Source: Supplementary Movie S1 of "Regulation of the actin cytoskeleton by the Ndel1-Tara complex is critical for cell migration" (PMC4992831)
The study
The authors use cultured SH-SY5Y cells to study two proteins, Ndel1 and the actin-bundling protein Tara, in cell movement and actin organization. They overexpress the proteins, knock them down or express a deletion mutant of Tara, and follow filopodia in live cells.

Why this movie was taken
It is the control of a set of nine movies, for comparison with cells in which Tara or Ndel1 is altered. The exact control construct is not stated. Cells express RFP-UtrCH (the actin-binding domain of utrophin fused to RFP), which marks F-actin; it is shown here in greyscale, brighter where there is more signal. In fixed cells the authors defined filopodia as thin (under 1 µm wide) UtrCH-positive protrusions reaching at least 0.75 µm from the leading edge. Spinning disc confocal, single panel, one frame every 10 s for 20 min (121 frames). No clock or scale bar is printed; scale is not given.

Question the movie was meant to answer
How does F-actin at the cell periphery behave over time in control cells, and how long do individual filopodia last from appearance to disappearance?

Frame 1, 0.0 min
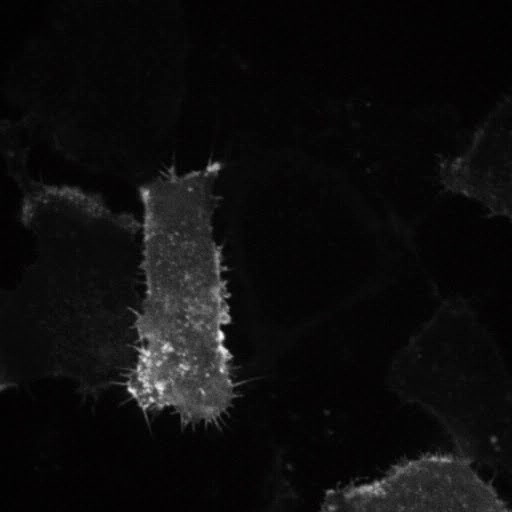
These SH-SY5Y neuroblastoma cells carry an actin cortex under the membrane and push out filopodia, thin fingers each built around a bundle of parallel filaments. In other cells, formins and Ena/VASP add actin at the filopodial tip while cross-linkers such as fascin stiffen the bundle, and retrograde flow draws it back toward the cell body. A filopodium lasts as long as assembly and bundling hold out against flow and disassembly, so lifetime is a sensitive readout for Tara, which bundles actin, and its possible partner Ndel1. This control sets the baseline. RFP-UtrCH reports where F-actin is, not how fast it turns over.

At the start, the best-expressing cell is elongated and its F-actin is unevenly distributed. Its broader end bears a fringe of straight filopodia, several quite long, and dense actin clusters that could be small ruffles, dorsal protrusions or endocytic actin. One flank has short spikes and bright, rounded bulges, perhaps ruffles or small blebs, while the opposite, narrower end has only a few filopodia at its corners. The broader end is probably the more protrusive, but one frame cannot show direction of movement. Dimmer neighbours probably express less probe, so their brightness cannot be compared as F-actin content.

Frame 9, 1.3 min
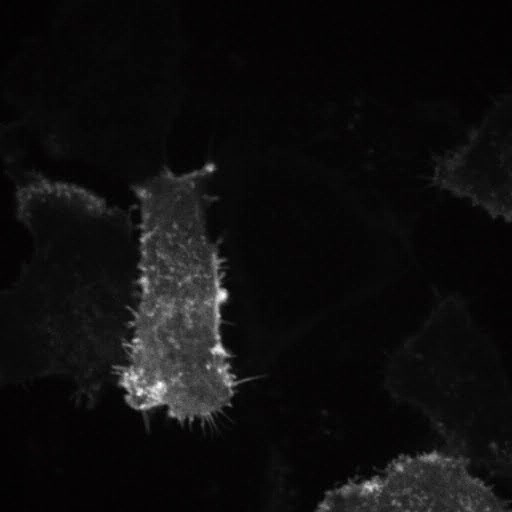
The cell is remodelling its edge piecemeal: within about a minute some protrusions collapse while others persist. Along the flank, the rounded bulges flatten by roughly 0.8 min, leaving a straighter, actin-rich border with short spikes; two compact F-actin foci then stand out there. Blebs re-covered by cortex and pulled in by myosin, or small ruffles folding back, would both fit.

Filopodia differ in stability. The long one on the flank near the broad end is present throughout, so it outlasts this interval, as do several in the terminal fringe, whereas many short flank spikes change from frame to frame. Persistent ones may be better bundled or tip-anchored.

The narrow end loses short filopodia and bows inward between its corners, from which faint threads extend. This suggests local retraction between attached points, with the threads perhaps retraction fibres. Mid-cell actin puncta become short streaks, possibly surface microvilli or ridges, though a slight focus change could contribute.

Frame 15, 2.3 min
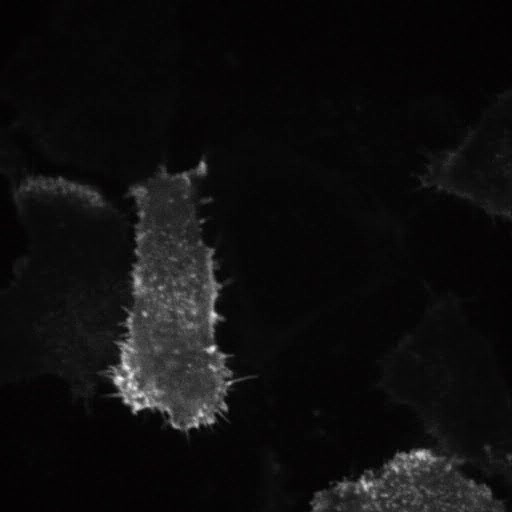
The broad end is redistributing its protrusive actin. Filopodia of the terminal fringe, which earlier seemed stable, mostly shorten or vanish by about 2 min, leaving short spikes and a bright, beaded rim. Tip assembly has probably slowed enough for retrograde flow and disassembly to win, although tilting out of the thin optical section could hide some. The long flank filopodium persists at nearly the same length, so its lifetime already exceeds 2 min and turnover is set filopodium by filopodium.

At the adjacent corner, the dense F-actin patch spreads into a band along the margin, and new or lengthened spikes radiate from it. Local branched actin may be feeding filopodial bundles there, but UtrCH cannot identify the nucleator.

On the flank, the upper focus disperses by about 2 min, while the lower one fades and then partly brightens again near the same place, as expected for repeated local assembly. The cell's sideways shift is shared by its neighbours, so it is not migration.

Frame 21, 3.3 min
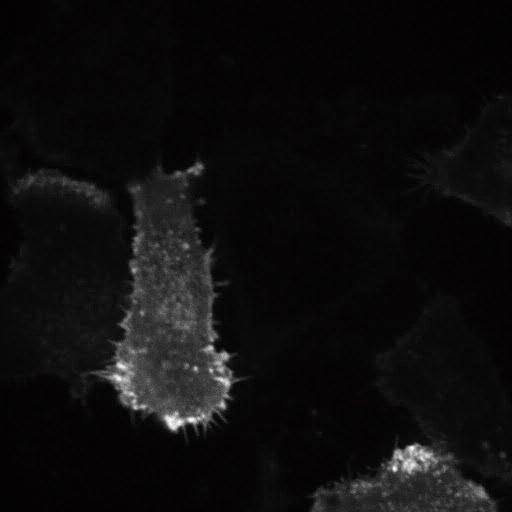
The broad end switches back to protrusion after its filopodia collapsed. The notch between its corner and tip fills in by about 2.8 min. A compact F-actin cluster then builds on that part of the rim through 3.3 min, with several straight filopodia projecting beside it. This fits a local burst of actin assembly, perhaps a small ruffle, supplying filaments for new bundles, so the earlier collapse was a pause rather than lasting retraction. At the corner, the actin band breaks into denser clumps and its longer filopodia converge on a shared base, as if neighbouring bundles were merging.

The long flank filopodium looks shorter and fainter but survives, so it has lasted at least 3.3 min. A row of bright puncta appears inside the margin nearby, peaking around 3 min; endocytic actin or dorsal microspikes could explain it.

One neighbour also concentrates F-actin at its edge, and another extends a fan of filopodia. Surface puncta fade in two cells together, so a focus change may contribute.

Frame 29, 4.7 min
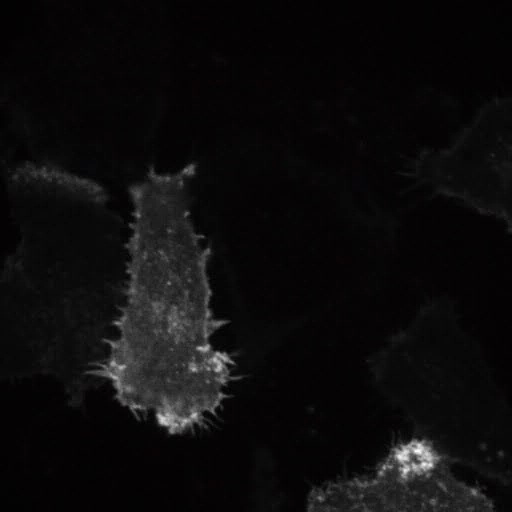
The cell is moving actin assembly between sites along its edge while keeping some filopodia. At the corner, the dense F-actin band thins steadily from about 3.8 min, yet the converging filopodia there persist. Once formed, these bundles apparently do not need a thick actin meshwork at their base.

On the opposite flank, F-actin clumps bulge outward by 4.0 min, and by 4.7 min clumps also lie inside the margin. A ruffle folding back over the cell would fit, although local assembly on the dorsal surface could look the same. Just beside it, a new spike appears around 4.2 min and becomes a broad-based, tapered protrusion, while a short flank spike farther toward the narrow end disappears within about a minute. The long flank filopodium survives, so its lifetime exceeds 4.7 min.

The terminal cluster broadens and persists, supporting sustained renewed assembly there. The brightest neighbour's edge patch becomes more compact, with fine filopodia around it, so concentrated actin beside filopodia is not unique to one cell.

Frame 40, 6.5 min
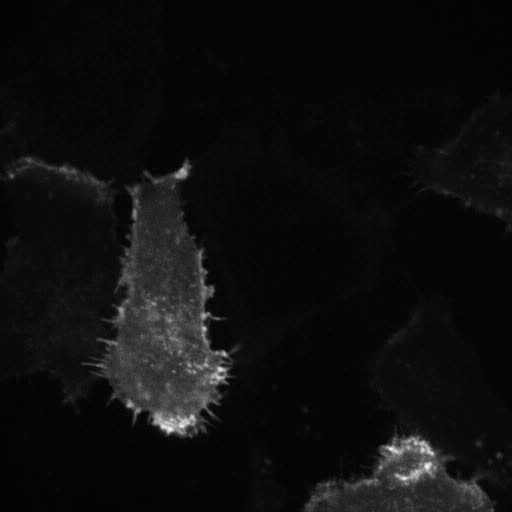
The cell now remodels its filopodial bases while individual filopodia meet different fates. At the corner, the converging bundles splay from about 5.3 min into separate, nearly parallel filopodia as the remaining dense actin at their base thins. Their earlier convergence was therefore not a lasting merger. The tapered protrusion on the opposite flank loses its broad base by 5.0 min and becomes a slender filopodium, present ever since and now at least 2.2 min old. Network actin is probably disassembling around a more stable, cross-linked core.

The long filopodium nearby shortens from about 5.5 min and is only a stub by 6.2 min. Present from the start, it lasted at least 6 min and ended gradually, as expected when flow or disassembly slowly overtakes tip assembly. Beside it, the clumps disperse by about 5.7 min, then brighten again at the margin. The terminal cluster changes shape but persists.

The brightest neighbour's compact patch opens into a ring with a dimmer centre, growing about a third wider between 4.3 and 6.5 min. An outward actin wave, a macropinocytic cup or an expanding circular dorsal ruffle, which in other cells spreads from a local spot (PMC5481797), could explain it; a single optical section cannot distinguish them.

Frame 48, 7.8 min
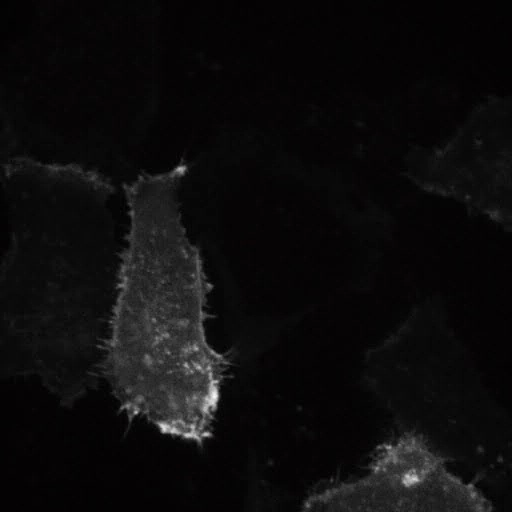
The broad end now extends new membrane and then builds dense F-actin along its margin. Beside the terminal cluster, a small, relatively actin-poor bulge emerges by 7.0 min and expands through 7.3 min; by 7.7 min a bright rim borders the end, which has become angular. A bleb regaining its cortex would fit, as would a thin lamellipodium that stalls and folds back. The straightened margins suggest tension, perhaps from myosin.

On the adjoining flank, marginal clumps consolidate into a band nearer the tip, while several spikes between them disappear, either disassembled or absorbed by the advancing edge. At the opposite corner a new filopodium grows from about 6.3 min to full length by about 7.3 min. The slender flank filopodium, the former tapered protrusion, is shortest at about 7.5–7.8 min but has lasted about 3.5 min.

The brightest neighbour's ring reaches its widest by about 7 min, then its outer arc fades and the arc nearest the cell centre condenses to one focus by 7.7 min. This favours an outward-spreading wave or ruffle that breaks up over a cup closing on its centre, since no inward contraction is seen.

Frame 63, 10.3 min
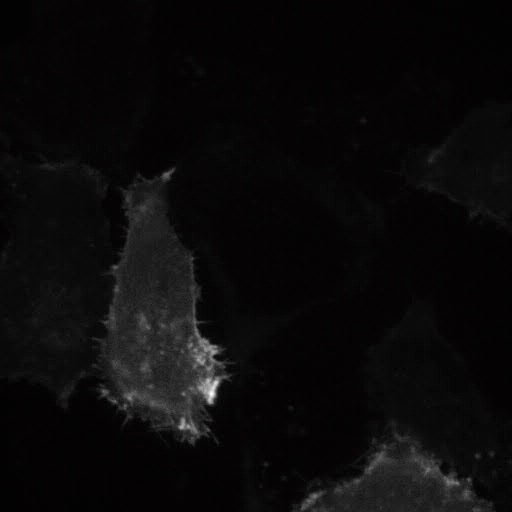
The broad end is changing from dense marginal F-actin back to filopodia. The terminal band gathers into a compact cluster by 9.5 min, then thins as straight filopodia emerge, leaving a splayed fringe by 10.3 min. Branched filaments in the cluster were probably bundled into filopodia or disassembled to supply monomer.

Meanwhile the shoulder swells from about 8.3 min into an actin-rich lobe covered in short filopodia, and a notch separates it from the tip. Protrusion is thus splitting between two sites.

The long filopodium at the opposite corner shortens by 8.7 min and is gone by about 8.8 min, a complete life of roughly 2.4 min. The slender flank filopodium that arose from the tapered protrusion never disappears: it lengthens again by 8.8 min and still stands at 10.3 min, about 6 min after it formed. A filopodium can therefore shorten and regrow.

The remaining bright arc of the brightest neighbour's ring thins and disappears by 10.0 min. However, fine surface puncta also fade there and in other cells, leaving smooth interiors. The optical section is probably rising from the basal cortex into the cell bodies, which may exaggerate this loss.

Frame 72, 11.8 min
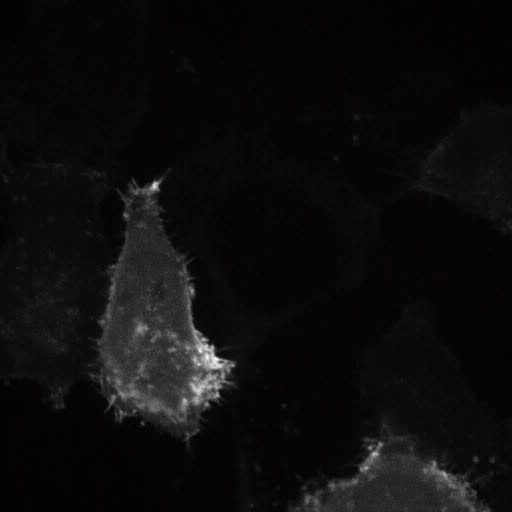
The cell now concentrates its F-actin in the shoulder lobe while the tip gives up its fringe. The lobe keeps its dense actin and pushes outward, its short filopodia changing repeatedly, and by about 11.7 min it has spread toward the tip, largely filling the notch. At the tip, filopodia collapse by 10.7 min into a thin bright rim that then fades, leaving a dim, mostly smooth bulge with one or two spikes; the thin tip may also be dropping below a rising optical section. Competition for monomer or nucleators could link these changes, but local regulation would do the same.

The slender flank filopodium beyond the shoulder finally shortens from about 10.7 min and is gone by about 11.0 min, after roughly 6.5 min. Farther along that flank, a filopodium lasts only from 10.5 to 10.7 min; a small triangular protrusion replaces it by 10.8 min and collapses to a compact bump by 11.3 min, as expected for a microruffle that fails to attach. At the opposite corner, a few longer filopodia persist for about a minute.

The narrow end draws into a neck and gains spikes and bright actin, probably contraction against attached corners. The brightest neighbour shows edge patches on both sides of its apex by about 11.3 min, consistent with renewed assembly.

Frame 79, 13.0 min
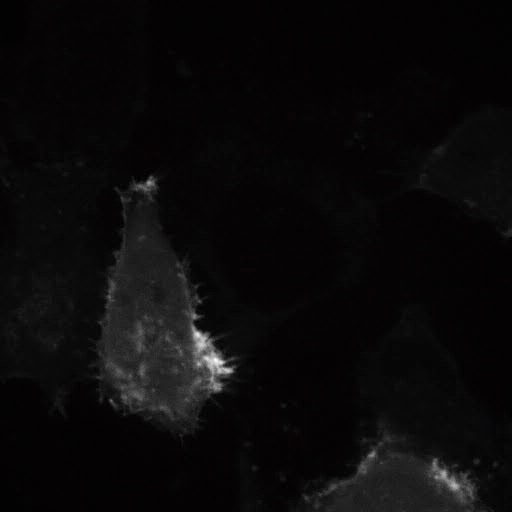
The shoulder lobe is condensing its F-actin and sending out longer filopodia instead of spreading further. Its dense meshwork withdraws from the side nearest the tip and gathers into a narrower marginal wedge, partly reopening the notch. Straight filopodia radiate from it by about 12.3 min and lengthen by 12.7 min. As in the earlier tip cluster, branched filaments may be bundled into filopodia, though tip elongation from an existing base would look similar.

Just beyond the lobe, new spikes appear by 12.3 min; a small tapered protrusion follows by 12.7 min and breaks into short spikes by 13.0 min, so it lasts well under a minute.

The mid-cell focus stretches into a streak, then fades. The narrow end loses most spikes along its neck but keeps a compact cluster at one corner. The brightest neighbour thins its rebuilt patch while a denser one forms on its opposite shoulder, so it too relocates assembly. All cells dim together because the display is scaled to the brightest actin, now in the lobe; relative to the cytoplasm, the lobe has become denser. Dark, nucleolus-like spots now show in the cell body, so the section lies at nuclear height.

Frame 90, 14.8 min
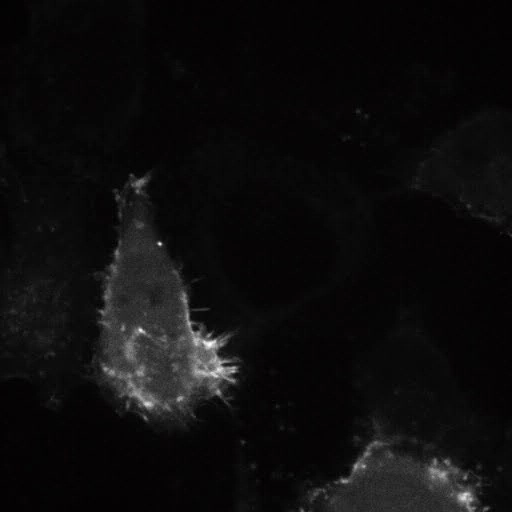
The shoulder lobe is turning its dense F-actin wedge into discrete bundles. Its filopodia converge on a bright central focus by about 14.0 min, then this core opens, leaving separate tufts of thicker filopodia around a dimmer interior by 14.8 min. Loss of branched network between better cross-linked bundles would fit, with neighbouring filopodia perhaps coalescing, and strengthens the earlier idea that meshwork gives way to bundles.

Just beyond the lobe, an actin-rich edge lifts outward by 13.7 min and breaks into spikes, some lying along the margin at 14.0 min. Most are gone by 14.5 min, leaving a smooth, thin cortex. One isolated filopodium grows there from about 14.2 min, pivots about its base and lies straight out at 14.8 min, so it has lasted at least half a minute if it is the same one throughout.

Mid-cell puncta give way to a curved streak, possibly a dorsal ridge or ruffle, while F-actin builds behind the dim tip bulge. The narrow end's cluster compacts, then thins to a short tapered projection. The brightest neighbour's new patch splits into two clusters, so its local assembly is also short-lived.

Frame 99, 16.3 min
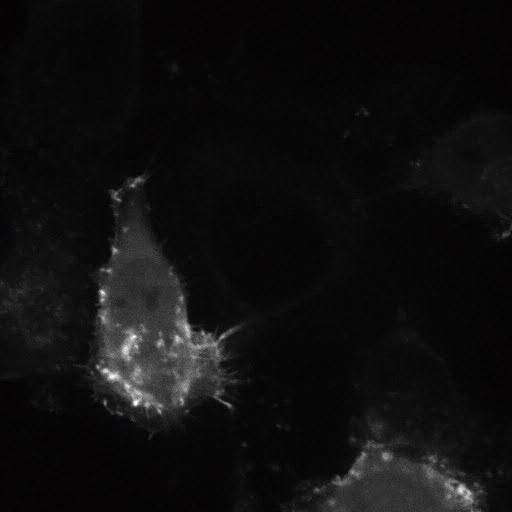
The shoulder lobe is losing its meshwork from view while a few strong bundles stay. Its tufts loosen by 15.0 min, and F-actin briefly reconcentrates on the side toward the narrow end at 15.3 min. It then dims until only sparse filopodia stand out by 16.3 min. A thick, tapered filopodium persists there from about 15.7 min, and another, on the tip side since about 14.7 min, also remains. Cross-linked bundles outlasting branched network would fit, but the nucleus is now clear in the cell body, so the section lies well above the substrate. A thin lobe sinking below it, with upward-leaning filopodia still crossing it, would look the same. The isolated filopodium on the flank is gone by 15.0 min, after at most about 50 s.

F-actin meanwhile becomes prominent elsewhere. The mid-cell streak becomes an arc in a broken ring by 15.3–15.7 min, then thickens into clumps, as a circular dorsal ruffle or actin wave might. A dense band consolidates behind the tip's fine fringe; it could be a contractile or retrograde-flow boundary, or upper cortex cut where the cell slopes down toward its tip. Puncta along the opposite flank grow into bright foci, which could reflect redistribution of assembly or the changing section.

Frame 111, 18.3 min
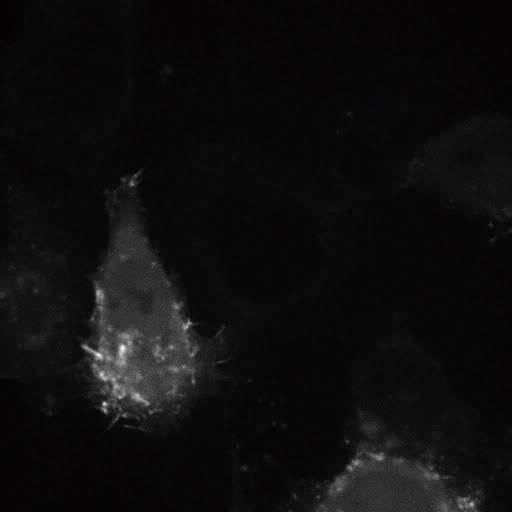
The shoulder lobe passes out of the optical section, and its stronger bundles drop from view after it. Only a diffuse haze of the lobe remains, fading steadily, as expected for a thin sheet lying below focus; true disassembly may add to this but cannot be separated from it. The thick, tapered filopodium stays bright through about 17.3 min, thins by 18.0 min and is a faint, disconnected fragment by 18.3 min, so it lasted at least 2.3 min. The tip-side one shortens to a dot by about 17.5 min, at least 2.7 min after it appeared, and a compact tuft that forms between them by 17.0 min dwindles. A bundle slipping through the section would shorten in this way, so none of these is a secure endpoint.

Protrusive actin is now most evident at the tip and opposite corner. Beyond the dense band, long bundles lie along the tip margin by 17.3 min, kink, and splay into bright spikes by 18.0 min that partly fade by 18.3 min. Filopodia swinging sideways or folding back would explain this. A thick, straight bundle appears at the corner between 18.0 and 18.3 min, too fast to separate assembly from rotation into focus. The mid-cell clumps persist, while the narrow end's clusters thin.

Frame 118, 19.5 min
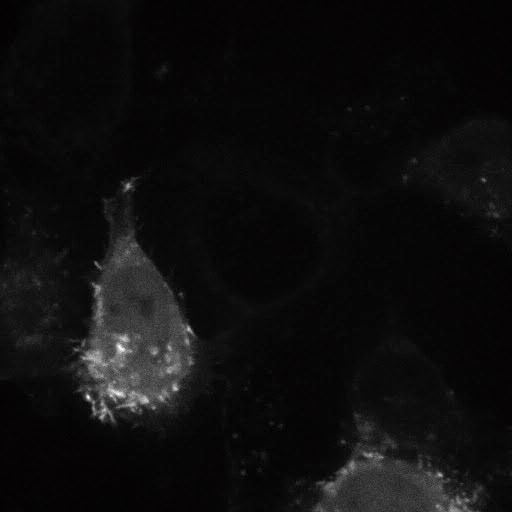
The cell shows its main protrusive actin at the tip corner, while the shoulder has left view. At 18.5 min a filopodium briefly spans the gap to the shoulder margin, so some of the disconnected fragments seen at 18.3 min were probably filopodia crossing the optical section rather than base-severed remnants. From 18.7 min the margin is smooth and rounded, with only short foci, but a faint haze still lies where the lobe was. This edge is therefore probably the side of the rounded cell body higher up, and the lobe's retraction cannot be claimed.

The dense band behind the tip holds until 18.7 min, then breaks into clumps by 19.0 min, which line the tip margin by 19.5 min. A compact F-actin focus appears at the tip corner by 19.0 min, elongates, and splays into a tuft of short filopodia, again suggesting that dense actin is resolved into bundles. The thick bundle at the opposite corner is lost as a separate structure by 18.7 min, leaving an actin patch with fine spikes.

Mid-cell clumps fragment, consistent with a ruffle or wave disassembling. The neck narrows while one end cluster persists; contraction against a remaining attachment would fit, though a higher section would also cut the process thinner.

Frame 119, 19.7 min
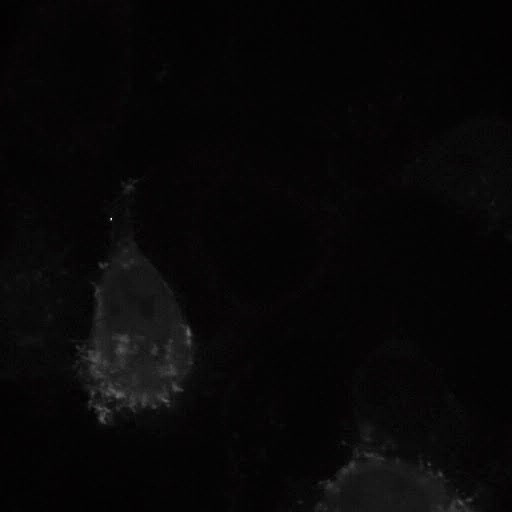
The cell keeps its actin layout over these 10–20 s. The sudden dimming is not F-actin loss: every cell and its diffuse cytoplasmic probe darken together, probably because one intense single-pixel speck beside the neck has reset the display scale. Brightness therefore cannot be compared with 19.5 min, only shape and position.

Judged that way, the tip remains the main protrusive site. The corner tuft loses its distinct splayed filopodia and becomes a compact clump, so those filopodia have probably shortened, folded together or tilted out of the section. Along the rest of the tip, the marginal clumps now appear as a row of short, outward-pointing spikes, with a stubby one where the tip meets the shoulder. This fits the repeated conversion of dense actin into small bundles, though lower contrast blurs the detail. The shoulder keeps a short marginal streak without long filopodia, and the narrow end's star-shaped cluster persists, consistent with continued attachment there.

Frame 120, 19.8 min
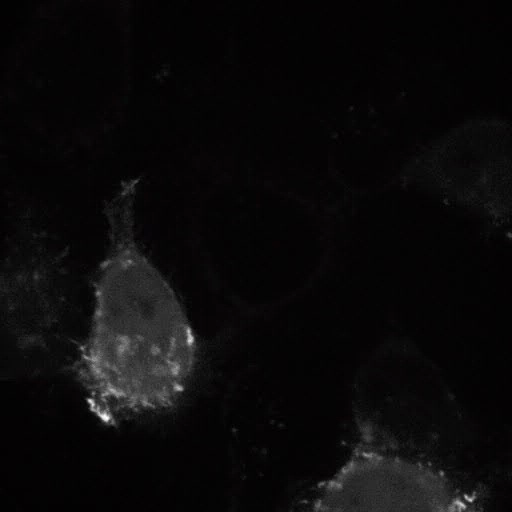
The cell is concentrating F-actin at the tip corner, while the rest of its layout holds. The isolated speck is gone and all the cells brighten together, which supports reading the previous dimming as a display effect; only contrasts within each frame are therefore informative.

By that measure, the corner clump, which had matched the other tip clumps, is now clearly the densest structure. It has become a compact oblique band, partly separated from the tip margin by an actin-poor gap. Filopodia folding together into a bundle, or a small ruffle turning edge-on, would fit. In 10 s, folding or movement into focus is at least as likely as new assembly.

Along the tip, the outward spikes blur into a low, uneven rim, so these small bundles are short-lived or easily tilted. The shoulder streak tightens into a dense marginal focus, still without long filopodia. At the corner opposite the shoulder, a thin straight filopodium stands out beyond the shorter ones, so protrusion continues there too.

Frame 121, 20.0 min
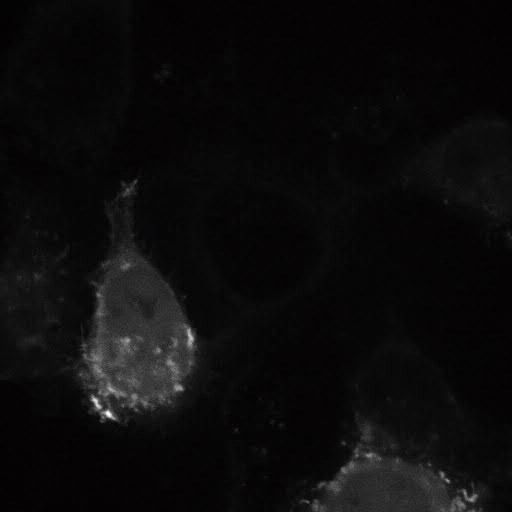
The cell is still reworking its tip-corner F-actin as the movie ends. The compact oblique band opens into two dense streaks joined by a fainter gap, with short fine projections near the outer one. Two bundles separating, or a ruffle breaking up, would fit. The split weakens the idea that the band was folding into one lasting bundle, although tilting through the section could also divide it.

At the opposite corner, the thin straight filopodium is gone within 10 s, while a fine spike now lies nearly parallel to the flank nearby. The filopodium may have swung sideways, or retracted as another formed. The shoulder focus stretches into a marginal streak without long filopodia, and the mid-cell clumps and the narrow end's cluster persist.

Over the movie, this control cell therefore shows filopodial lifetimes ranging from under half a minute to about 6.5 min, with dense actin sites changing around its edge. The early lifetimes, measured while the section lay near the substrate, are the more secure part of the baseline for judging Tara and Ndel1.

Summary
The control cell keeps remodelling F-actin at its edge, moving dense protrusive sites while filopodia form and vanish around them. In other cells, filopodia last while tip assembly and bundling outpace retrograde flow and disassembly. At 0.0 min, a fringe covers the broad end; most of it collapses by about 2 min. A dense cluster rebuilds at the tip by 3.3 min and is still present at 4.7 min. It thins into filopodia by 10.3 min, while a shoulder lobe grows from 8.3 min and dominates at 11.8 min. That lobe dims from 15 to 18.3 min, and the densest F-actin in view is at the tip corner by 20.0 min. Meanwhile the narrow end draws into a neck with a persistent actin cluster, probably contraction against an attachment.

The optical section rises during the movie. Surface puncta fade from several cells at about 7–10 min, and nuclei are in view from about 12–13 min. Early frames show the basal edge; late frames cut the cell bodies. The lobe fades into a blurred haze, so its disappearance is probably largely loss of focus. Each frame is also scaled to its own brightest spot, so brightness cannot be compared between times.

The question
The movie answers the question partly. Peripheral F-actin clearly reorganises over one to several minutes: compare 0.0, 4.7 and 11.8 min. Individual filopodia differ widely. A slender flank filopodium appeared at about 4.3 min, shortened and regrew, and was gone by about 11.0 min (about 6.5 min). The long flank one, present at 0.0 min, shortened to a stub by 6.2 min (at least 6 min). One at the corner lasted from 6.3 to 8.7 min (about 2.4 min). A flank spike lasted from about 2.3 to 3.8 min (1.5 min), and another only from 10.5 to 10.7 min (under half a minute). Two later ones on the lobe lasted at least 2.3 and 2.7 min, but their ends may be loss of focus. The range, under half a minute to about 6.5 min, is not a mean: only conspicuous filopodia of one cell were followed, at 10 s sampling.

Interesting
1. Dense F-actin repeatedly gives way to filopodia, at the tip (9.5–10.3 min) and shoulder (13–14.8 min). Branched network may be reorganised into bundles, as in the convergent elongation model (PMC2538570). I am moderately sure of the sequence, not of the mechanism. Arp2/3 inhibition, with labelled Arp2/3 and fascin imaged in three dimensions, would test this.

2. The brightest neighbour's compact patch opens at 4.7 min into a ring that widens by about a third until 7 min. Its outer arc then fades, leaving a focus on the inner arc at 7.7 min that is gone by 10.0 min. Circular dorsal ruffles in other cells expand, then contract and collapse (PMC5481797); here only the expansion is seen. An actin wave or spreading ruffle fits better than a closing cup; I am fairly sure of the widening, but the rising section clouds the end. Fluorescent dextran and z-stacks would show whether it internalises fluid.

3. The main cell changes from a broad column to a teardrop with a thin neck ending in an actin cluster (0.0 versus 20.0 min). Contraction against a lasting adhesion could explain it. The narrow end is already about a quarter narrower by 5 min, while the section is still basal, so I am fairly sure narrowing begins; the later rounding could be exaggerated by focus. Paxillin imaging, myosin inhibition and z-stacks would test this.

